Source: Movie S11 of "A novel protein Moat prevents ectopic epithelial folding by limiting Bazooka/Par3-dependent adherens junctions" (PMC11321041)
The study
The authors examine living and fixed early Drosophila embryos lacking the gene moat, and ask how levels of contractile myosin and of adherens junctions (cell-cell junctions containing E-Cadherin) relate to cell shape change and tissue folding on the ventral side.

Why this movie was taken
It compares the ventral mesoderm of a wild-type embryo (top row) and a moat-/- embryo (bottom row) during the stage of ventral furrow formation, by confocal live imaging. Left column: YZ cross section resliced from the stack. Right column: XY en face view of apical cell outlines. Red, cyan and yellow dots mark the same tracked cells over time in each embryo. The greyscale signal outlines cells; it is probably E-Cad::GFP, used for cell tracking elsewhere in the paper, but the marker is not stated for this movie. The clock reads mm:ss, from 00:00 to 14:00 over 15 frames (about 1 min apart). The frames show no scale bar. The wild-type panels are black in the last frame; this appears to be missing footage, not biology.

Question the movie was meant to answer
How do the apical cell outlines, the positions of the tracked cells and the cross-section shape of the tissue change over time in each embryo, and do the two embryos differ?

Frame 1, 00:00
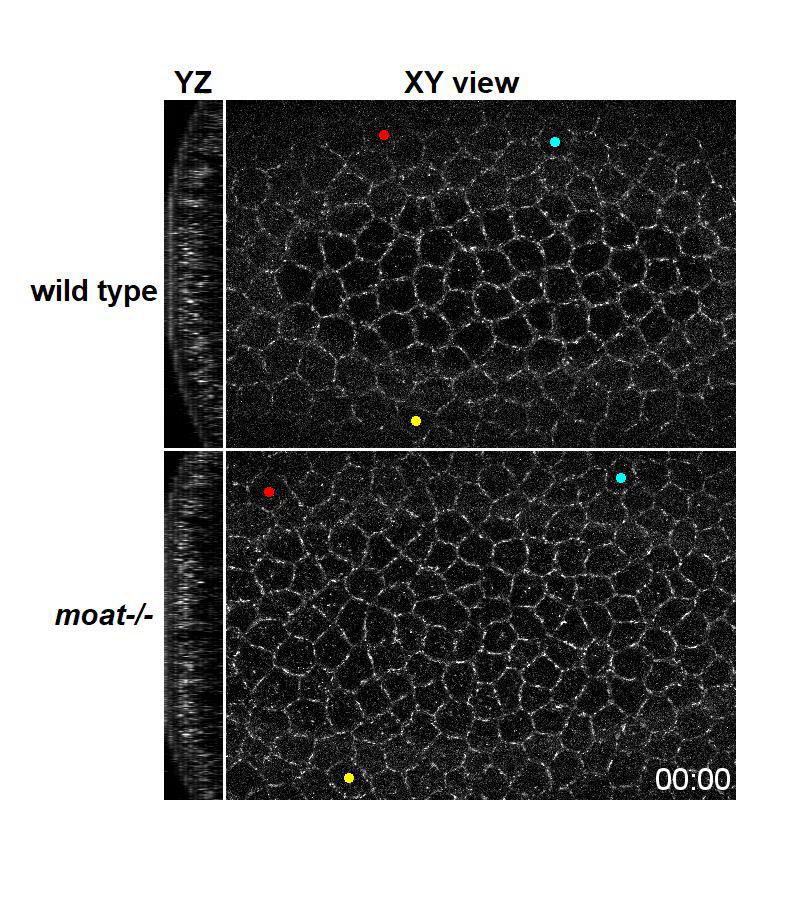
The sheet being filmed is the single-layered epithelium of the early fly embryo, seen over its ventral side, where the future mesoderm lies. Other work shows that in wild type the mesoderm factors Twist and Snail turn on apical Rho signalling here. Myosin II then contracts the actin meshwork under each apical surface, and E-Cadherin junctions couple these pulls from cell to cell. The apices shrink, mostly across the dorsal-ventral axis, the cells become wedge-shaped, and the sheet folds inward, drawing lateral neighbours toward the midline. The moat-/- embryo tests how constriction and folding proceed without this gene; tracked cells on both flanks will report tissue movement toward the midline.

Neither embryo has visibly begun to fold. Apices in both are polygonal and broadly rounded, with modest size variation and no band of narrowed cells along the midline. Their outlines are beaded, which would fit junctions still gathered as separate clusters if the marker is E-Cadherin. In cross section both surfaces bulge smoothly outward with no groove, the mutant's looking somewhat flatter, perhaps from mounting. The marked cells sit well apart on opposite flanks. Flank outlines are fainter where the embryo curves out of focus, so brightness there says little about junction levels. Myosin is not visualised, so contractility must be inferred from cell shape.

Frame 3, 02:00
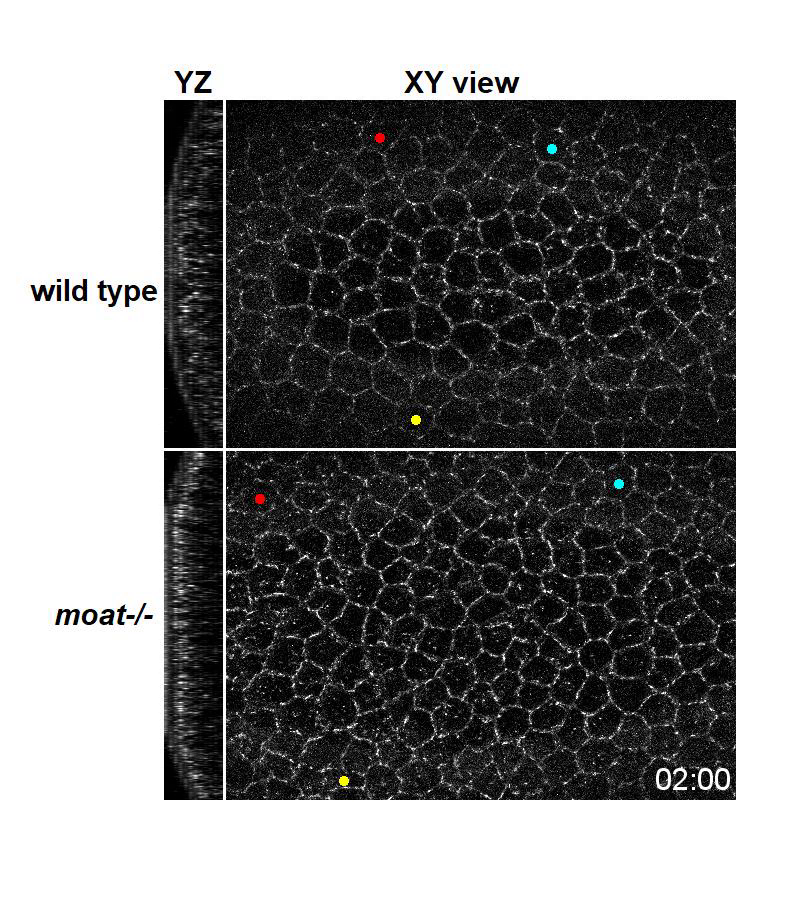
Both mesoderms are at the threshold of constriction, with apices beginning to vary in size but no coordinated narrowing or fold yet. Near the wild-type midline, some apices look smaller and slightly less regular beside neighbours that stay broad. The mutant likewise has small apices scattered among large ones, though some of that unevenness was there at the start. In other work, wild-type constriction starts with asynchronous, pulsed myosin contractions, which could produce such a mosaic; two minutes cannot show whether these changes will persist.

The flanks have hardly been drawn in. The wild-type marked cells approach each other by only 1 to 3% of their separation. The mutant's marked cells mainly shift together, which is drift of the sheet, with an even smaller approach of about 1%. Both cross sections remain convex. The mutant's signal now forms a more continuous band near the surface and more puncta dot its apices. Over part of the sheet this band lies slightly closer to the embryo's outer edge, which itself stays in place, so junctional material is probably moving apically and a change of focus is a less likely explanation.

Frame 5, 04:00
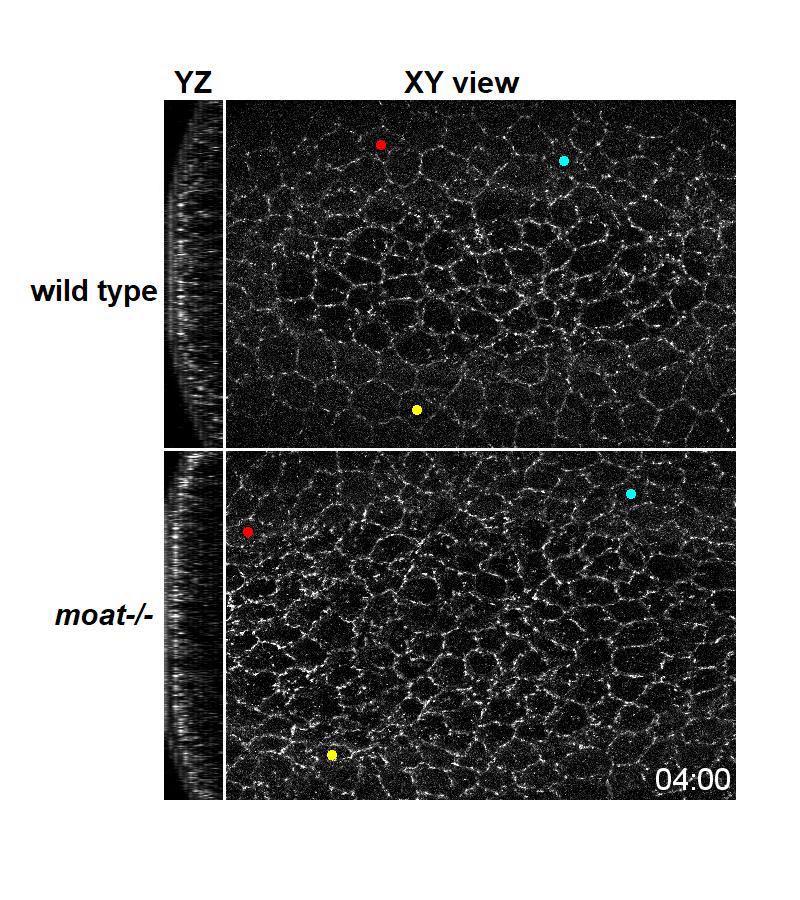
Both mesoderms have now begun coordinated apical constriction, and the mutant is drawing in its flanks more strongly. Its marked cells approach across the midline by about a fifth at one end of the field and an eighth at the other, against 6 to 8% in wild type. Mutant convergence is under way by 03:00 and accelerates, while most wild-type convergence comes in the last minute. Loss of moat therefore has not prevented apical pulling or its transmission to neighbours, though the embryos may not be exactly stage-matched.

Ventral apices narrow across the dorsal-ventral axis and many mutant ones become longer than wide along the anterior-posterior axis, as expected if pulling meets more resistance along the embryo's length; wild type shows this only slightly so far. The mutant sheet even lengthens by about 7% along that axis, as if yielding lengthwise while it narrows. Mutant constriction is patchy, with small, crooked apices beside round, open ones. Junctional signal brightens into denser spots in both, strongest in the mutant, and now lies nearer the outer surface in cross section, so clusters are probably moving apically as well as crowding together. Neither cross section shows a groove, so narrowing precedes visible folding.

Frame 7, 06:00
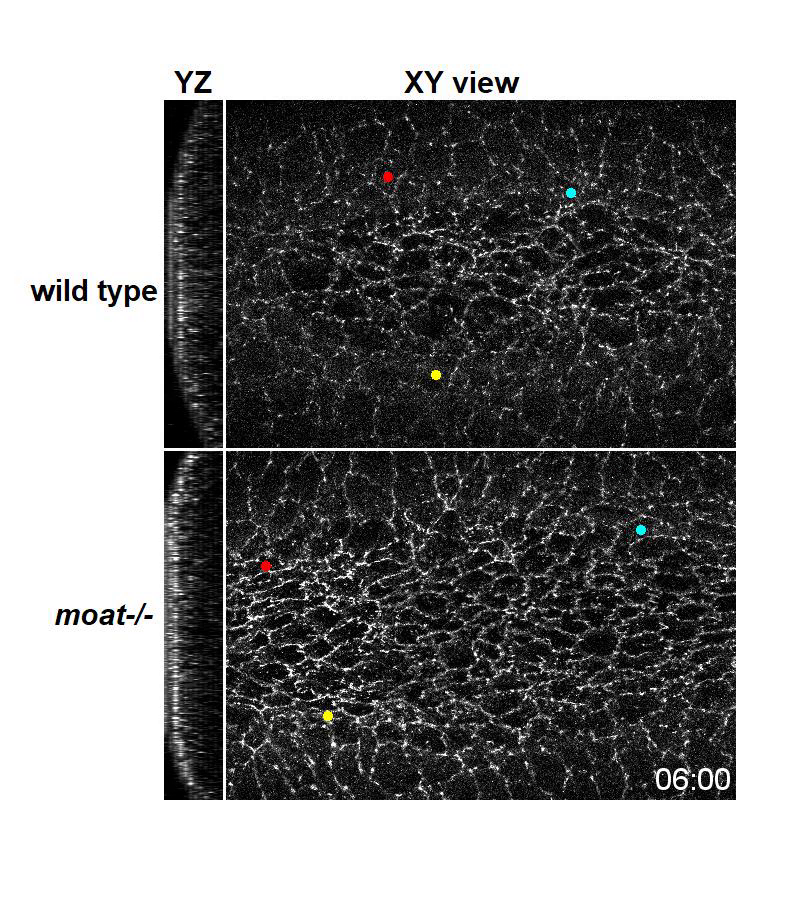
Both mesoderms are now in rapid apical constriction, and the wild type is catching up. Its marked flank cells close about a quarter of their remaining separation, faster in the second minute, while the mutant's close about 30% at a nearly steady pace. The mutant's early lead could therefore reflect an earlier start rather than stronger pulling.

Ventral apices in both are squeezed across the dorsal-ventral axis into narrow, anterior-posterior elongated shapes, and their crowded junctions form a bright mesh, densest toward one end of the mutant. Flanking cells respond oppositely, with outlines drawn out toward the midline, most clearly in the mutant. This suggests that they are stretched by their constricting neighbours and that junctions still transmit tension without moat. Broad apices persist among narrowed ones in wild type too, so patchiness alone does not distinguish the mutant. Neither cross section has a groove: constriction is still drawing tissue in along the surface, without visible invagination.

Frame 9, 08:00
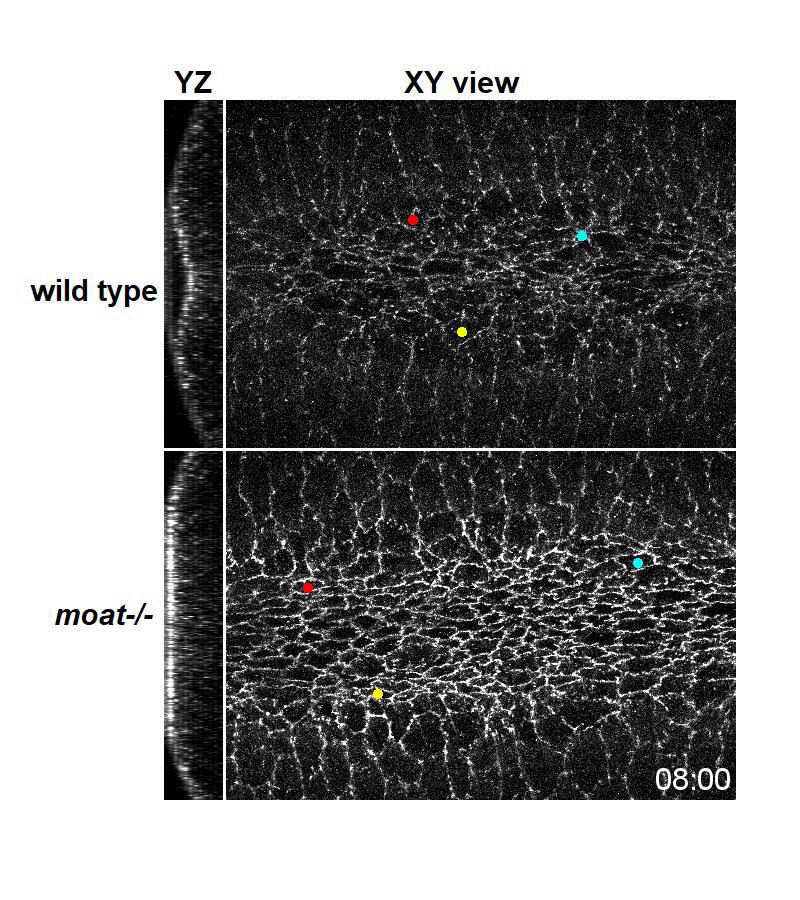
The wild-type mesoderm has begun to fold, while the mutant keeps constricting without bending inward. In the wild-type cross section, a flat ventral surface becomes slightly dented at the midline by 07:00, and the dent deepens into a clear, shallow groove at 08:00. Its marked flanks close 43 to 47% of their remaining separation, against about 30% in the mutant, so wild type now converges faster.

Mutant contraction has not failed: most central apices are now thin and anterior-posterior elongated, sharply bordered by broad flank cells, and the marked cells also draw about 12% closer along that axis (8% in wild type). Yet its junctions form a bright, flat band at the surface. Apical shrinkage and inward bending therefore look separable here, although a delay, or flattening from mounting, remains possible.

The mutant's junctional outlines are denser and more continuous, probably from crowding and perhaps from more junctional material. The wild type's dimmer midline may partly reflect junctions moving deeper, so brightness alone cannot establish a difference in level.

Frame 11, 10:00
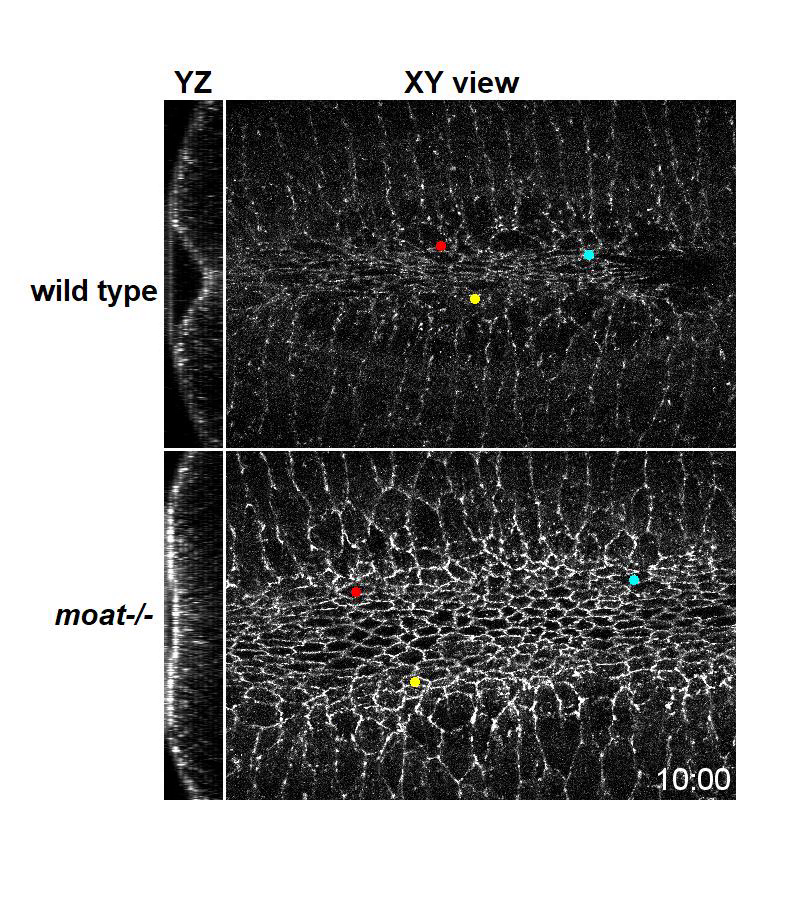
The wild-type mesoderm is now invaginating, and its shallow midline groove deepens into a steep V by 10:00. Its marked flanks close a little over half of their remaining separation, faster in the second minute, while midline apices are compressed into thin slits and drop out of view near one end of the field. Inward bending now probably adds to apical constriction in drawing the flanks together.

The mutant is still contracting, but more slowly across the midline and almost entirely within the surface. Its marked flanks close 15 to 22%, and its cells also draw together by about 16% along the anterior-posterior axis, so contraction is nearly even in both directions. Wild-type marked cells shorten lengthwise too, by about 12%, so lengthwise contraction is not peculiar to the mutant; what differs is how little faster the mutant closes across the midline. Many central mutant apices accordingly shrink without losing their elongated shape, while their crooked outlines become straighter-edged, perhaps with tension better balanced around each cell. Its cross section has at most a very slight midline dip. Junctions therefore still hold a contracting sheet together, but contraction is not yielding a wild-type furrow on this timescale; late folding remains possible.

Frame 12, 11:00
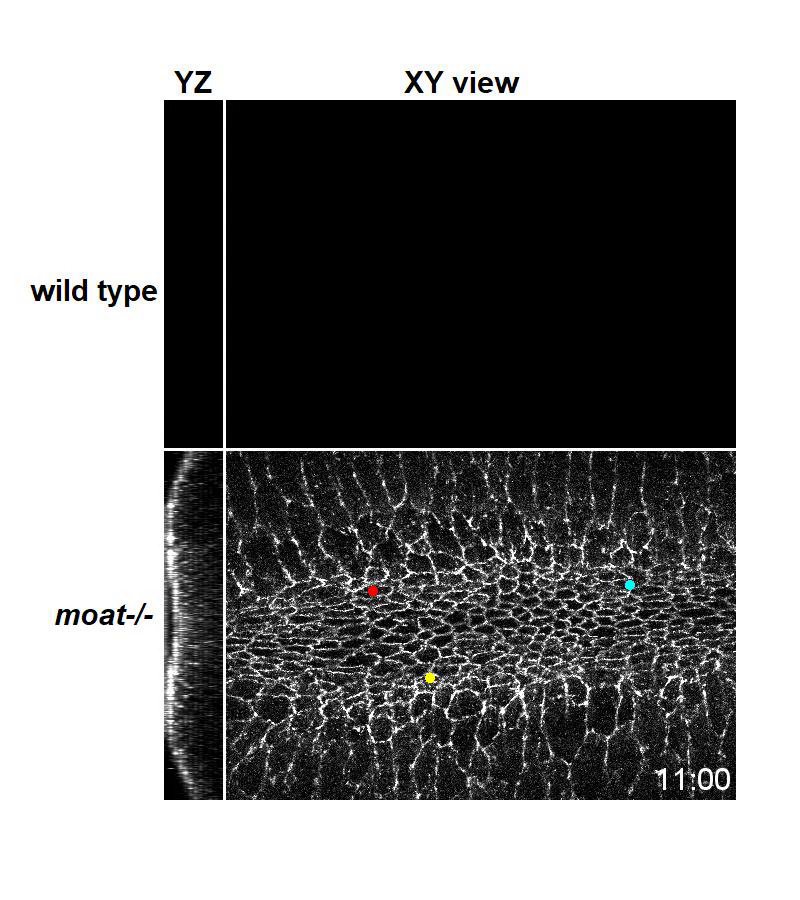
The mutant mesoderm is still contracting mostly within the surface, and it now shortens along the anterior-posterior axis about as much as across the midline. Its marked cells draw about 8% closer lengthwise in this minute, keeping the earlier pace, while the flanks close only 3 to 9%. Contraction across the midline is therefore slowing, probably because the stretched flank cells resist further pulling.

Central apices remain a mix of compact polygons and narrow strips within a continuous junctional mesh, bordered by large, open flank cells whose outlines are drawn toward the midline. The sheet thus appears to hold tension without tearing. Its cross section is no longer quite flat: the faint midline dip roughly doubles in depth and is now about as deep as the wild type's first dent at 07:00. Bending may therefore be just starting, four minutes later and after much more narrowing of the sheet, with marked flanks at about 30% of their starting separation against about half in wild type.

The wild-type footage is already missing at 11:00, so its last visible state is the steep V at 10:00, and later mutant changes have no simultaneous comparison.

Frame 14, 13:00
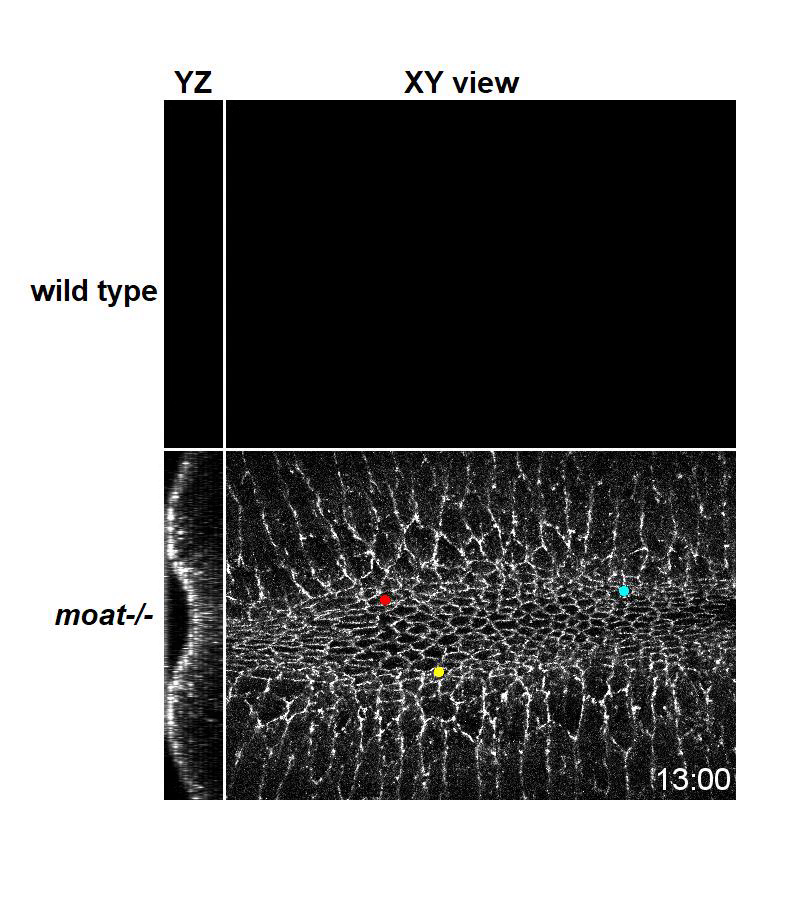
The mutant mesoderm is now folding, so the separation of constriction from bending suggested at 08:00 looks more like a long delay. Its slight dent deepens into a shallow midline groove by 12:00 and a broad, rounded trough by 13:00. The wild type passed similar depths at 08:00 and 09:00, about four minutes sooner, after a later or similar start to constriction.

Bending changes how the tissue is drawn in. The marked flanks close by 13 to 18% over the two minutes, mostly in the second, while lengthwise shortening slows to about 3 to 4% per minute. Tilting of the trough walls probably adds to this convergence. Flank cells stretch further toward the midline, so junctions still transmit pull.

Many apices on the trough floor remain open polygons, while those toward one end are squeezed into thin strips. The trough is about a third wider than the wild type's groove was at a similar depth at 09:00, so it is not simply an earlier stage of the same fold. Uneven or less complete narrowing of the floor may give this wider shape.

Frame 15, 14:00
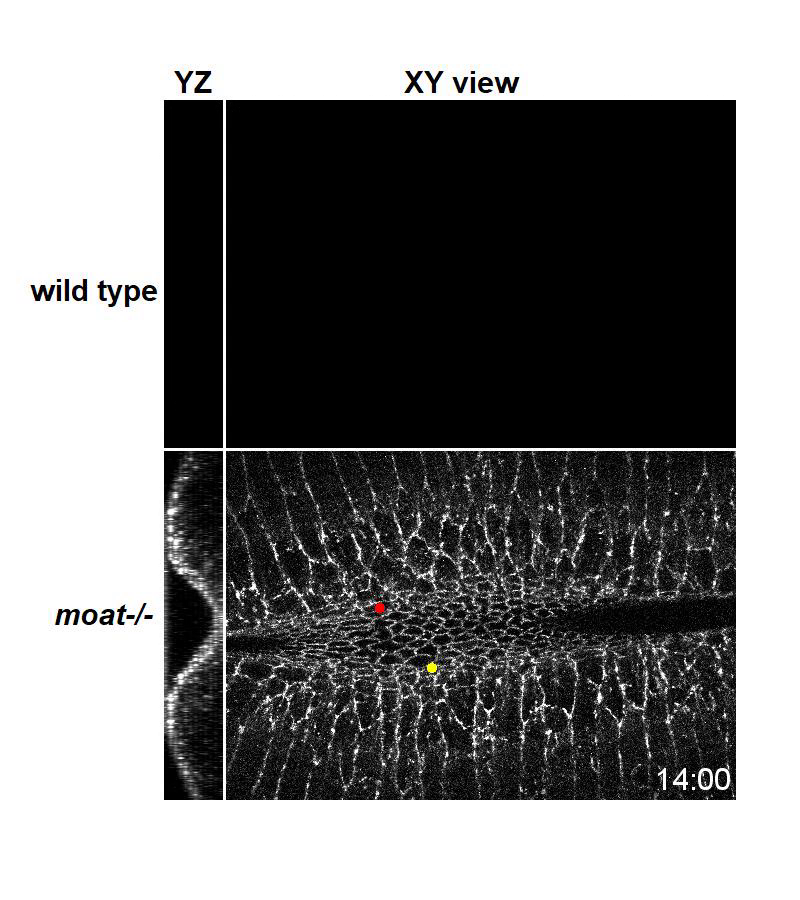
The mutant mesoderm is now invaginating quickly: the shallow trough of a minute ago roughly doubles in depth and becomes a steep, V-like furrow. In the two minutes since 12:00 it has sunk nearly twice as far as wild type did in the two minutes from a groove of the same depth at 08:00. Loss of moat therefore seems to delay the start of folding without slowing the fold itself. The furrow stays wider than the wild type's was at 10:00, in keeping with its less narrowed floor.

The furrow sinks unevenly along its length. Midline cells drop below the imaged depth at both ends, where apices were already thin strips, leaving dark slits; the continuous cross section argues against a tear there. One marked cell beside the longer slit is no longer tracked, probably because it sank. Between the slits, open polygons remain on the floor, perhaps because less constricted cells fold later. The two remaining marked cells close by about 17% across the midline, while the sheet's lengthwise shortening eases to about 3% in this minute, so inward bending now probably dominates convergence.

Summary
The ventral epithelium folds by shrinking its cell apices and passing the pull through junctions. In other work, Rho-activated myosin drives this; myosin is not shown here. Both sheets start convex with broad polygonal apices (00:00). By 04:00 both have begun coordinated constriction, the mutant having drawn in its flanks further, and junctions have moved nearer the outer surface. By 06:00 apices are narrowed across the dorsal-ventral axis and flank cells stretch toward the midline.

The embryos then diverge. Wild type is slightly dented at 07:00, has a shallow midline groove at 08:00 and a steep V by 10:00, its last footage. The moat-/- mesoderm keeps contracting within a nearly flat surface to 10:00, in a dense junctional mesh, shortening along the anterior-posterior axis as well as across the midline. It is slightly dented at 11:00, grooved at 12:00, a trough at 13:00 and a V at 14:00, about four minutes behind wild type. Once begun, its fold deepens at least as fast and is wider. So this mutant sheet constricts and transmits tension, but bends late.

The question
The movie answers clearly for these two embryos, and only partly for what moat does. In both, apices narrow and tracked flank cells converge, reaching similar separations at 08:00 (about 35–39% of the start in wild type, 37–44% in the mutant). Yet at 08:00 wild type is grooved and the mutant flat. Wild type first dents when its flanks are at about half their starting separation (07:00); the mutant reaches the same depth only at about 30% (11:00), so slower convergence does not explain its late folding. One embryo per genotype, uncertain staging, possible mounting effects and missing wild-type footage after 10:00 limit attribution to moat.

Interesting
First, convergence and bending come apart in the mutant (08:00 to 10:00). Contractility may be spread too evenly across the mesoderm, or cell depth and basal stiffness may resist bending. Other work adds a third candidate: folding passes from slow constriction to a rapid inward step that needs less apical myosin (PMC8896829), and disrupting the lateral ectoderm stalls this transition (PMC9081377). The mutant's late, fast fold resembles such a stall. The mismatch is fairly certain here; the cause is a guess. Myosin profiles, cell depth and lateral tissue compression at matched convergence, in several unflattened embryos, would test it.

Second, the marked mutant cells first move slightly apart lengthwise, then draw about a third closer from 04:00 to 11:00. Wild-type cells do likewise, moving apart to 07:00 and then closing by about a fifth in three minutes. The mutant's shortening is faster across the whole field, flanks included, so it could reflect more even tension or weaker lengthwise resistance. The shortening is clear; its link to moat is uncertain. Laser-cut recoil along both axes would test it.

Third, mutant cells sink first at both ends of the field, where apices were thin strips, leaving open polygons between (14:00). Local constriction may set where folding starts. The pattern is clear, but causation is only moderately likely; locally inhibiting or activating Rho optogenetically would test it.

